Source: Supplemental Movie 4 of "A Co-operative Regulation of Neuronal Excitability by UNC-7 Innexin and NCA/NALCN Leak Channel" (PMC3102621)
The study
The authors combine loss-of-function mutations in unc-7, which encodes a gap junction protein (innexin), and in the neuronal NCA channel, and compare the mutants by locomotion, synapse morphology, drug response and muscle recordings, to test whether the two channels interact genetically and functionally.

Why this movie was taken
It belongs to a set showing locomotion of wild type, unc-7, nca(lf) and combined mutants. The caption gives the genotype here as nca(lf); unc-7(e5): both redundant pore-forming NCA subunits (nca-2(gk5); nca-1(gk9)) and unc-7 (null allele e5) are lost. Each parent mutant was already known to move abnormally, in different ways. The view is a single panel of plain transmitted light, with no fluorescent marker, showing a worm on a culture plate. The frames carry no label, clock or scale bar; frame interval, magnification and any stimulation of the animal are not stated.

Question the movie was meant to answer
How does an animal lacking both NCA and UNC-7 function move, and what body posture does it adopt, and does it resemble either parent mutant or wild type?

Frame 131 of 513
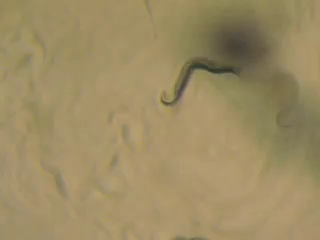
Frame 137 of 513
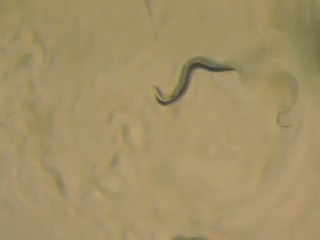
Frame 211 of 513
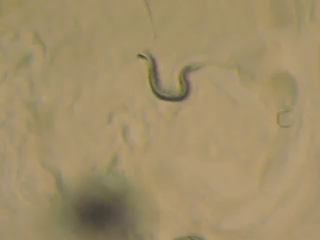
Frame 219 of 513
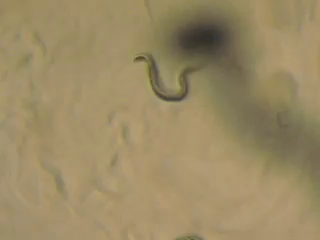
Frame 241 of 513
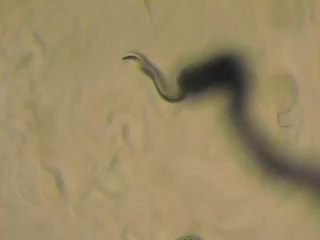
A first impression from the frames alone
Without NCA and UNC-7 the animal halts curved, never straight. Seen: in pick-free stalls the body stays in a U or S, and the animal never settles into an extended, nearly straight posture. Established: nca(lf) animals faint, often straightening as they halt, and unc-7 animals kink. Inference: losing UNC-7 removes the straight component of the faint but does not restore sustained travel, so posture and propulsion seem separable. One explanation is that UNC-7 (junctions or hemichannels) normally shunts or equalises excitation in low-excitability NCA-deficient neurons, so that without it local muscle drive persists. Agar friction holding a bend passively is a real alternative.

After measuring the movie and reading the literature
Double-mutant worm stays bent and keeps moving
One worm lacking both the NCA leak channel and UNC-7 stayed bent but never fully stopped after release from the pick, much as the source paper reports, while worms that did stop in the other movies stopped bent too, with or without UNC-7.

The test this claim needs, posture at true unprodded halts, cannot be run on this movie: none of the three named stalls (0 of 3) is a clean pick-free halt, and muscle activity was not recorded.

Worms without the NCA channel faint: prodded, they move, then relax and stop. Worms without the innexin UNC-7 kink. The first reader proposed that a worm lacking both halts curved, never straight, so that posture separates from propulsion.

What is seen in the single double mutant is bending. With the pick away its aspect ratio is 0.33-0.93, against 0.12-0.13 for a straight bar. In 299-327 the pick is on or beside the worm until about 323; in 502-511 it still slides; around 203-211 the body nearly pauses while the head swings. By whole-outline motion, 0 of 233 pick-free measurements are still.

The comparison movies remove the special meaning of a curved halt. nca(lf) flattens as it faints (0.24 to 0.18) but keeps a shallow wave. The double given UNC-7 back in its neurons becomes still in a bent zigzag, 0.34-0.35. unc-7 alone is also often still while bent, for example 20 of 41 measurements at 0.48-0.51. So bent halts occur with and without UNC-7, and agar may simply hold the last bend.

The best account is that losing UNC-7 replaces fainting with kinking. The source paper says so, and Figure 3A shows it; an earlier study describes unc-7 worms kinking and stopping. Two results limit this account. The unc-7 worms paused more than the double, so the likeness is in posture only. And evoked muscle current, which recovers in the double (0.58 nA in nca(lf), 1.20 nA), does not explain the behaviour: Cys-less UNC-7 lowers it by more than 40% yet does not restore fainting. The proposed shunting by UNC-7 and persistent muscle drive remain untested; resting event frequency stays low in the double, which does not favour drive at rest.

Also against my reading, the double's first bout slowed from 22 to 0.7 px per 24 frames, and body-only motion was low in 19 of 233 measurements, though travelling wild type gave 107 of 180.

What remains new is only counts from one prodded worm. Blind curvature and speed scoring of many undisturbed worms, with muscle calcium imaging, would decide it. Interest is low.

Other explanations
(a) Passive holding by agar or surface tension in the brief pause near 203-211: about 50% for that pause. For: a rescued fainter is still at aspect 0.34-0.35 and nca(lf) at 0.27. Against, as a whole account: shape keeps changing in 340-513. Not testable without muscle imaging.
(b) UNC-7 shunts or equalises excitation, so local muscle drive persists at halts without it: about 10%, untested. Resting mPSC frequency stays low in the double (36.2 against 57.3 Hz); evoked current recovers, but Cys-less UNC-7 separates that from locomotion.
(c) Prodding sets the posture: about 30% that unprodded rest differs; no unprodded pick-free stretch of the double exists. unc-7 worms before the prod were already bent.
(d) Tracking or compression artefact: under 3%; bends are plain by eye.

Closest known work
Nearest: PMC3102621 (source, opened): same genotype and the same no-faint, bent posture. Left as new: only counts of still frames and aspect ratios.
PMC2694797 (opened at passages): unc-7 worms kink, take a severely kinked posture within about one body length, and when reversing show sharp kinks and stop progressing. Same bent stopping; no nca(lf).
PMC9049526 (opened at passages): NALCN(lf) lowers body curvature and loss of the K2P channel twk-40 restores it. Same kind of suppression; different gene, curvature measured.
Kasap 2017, J Comp Neurol (reference title only, a check, not opened): freezing in NALCN deficiency corrected by blocking K+ channels and gap junctions.

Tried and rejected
Skeleton chord-to-length: script returned nothing; replaced by mask aspect. First masks cropped worms and merged pick marks; windows widened. Body-only motion rejected as a halt test because travelling wild type fails it. unc-7 worms, first judged by eye, were then measured in windows where they separate; some windows clip an end slightly. My earlier claims that unc-7 alone stays active and that evoked current fits the behaviour were dropped. Searches for curvature at halts in nca; unc-7 doubles found nothing beyond the source.

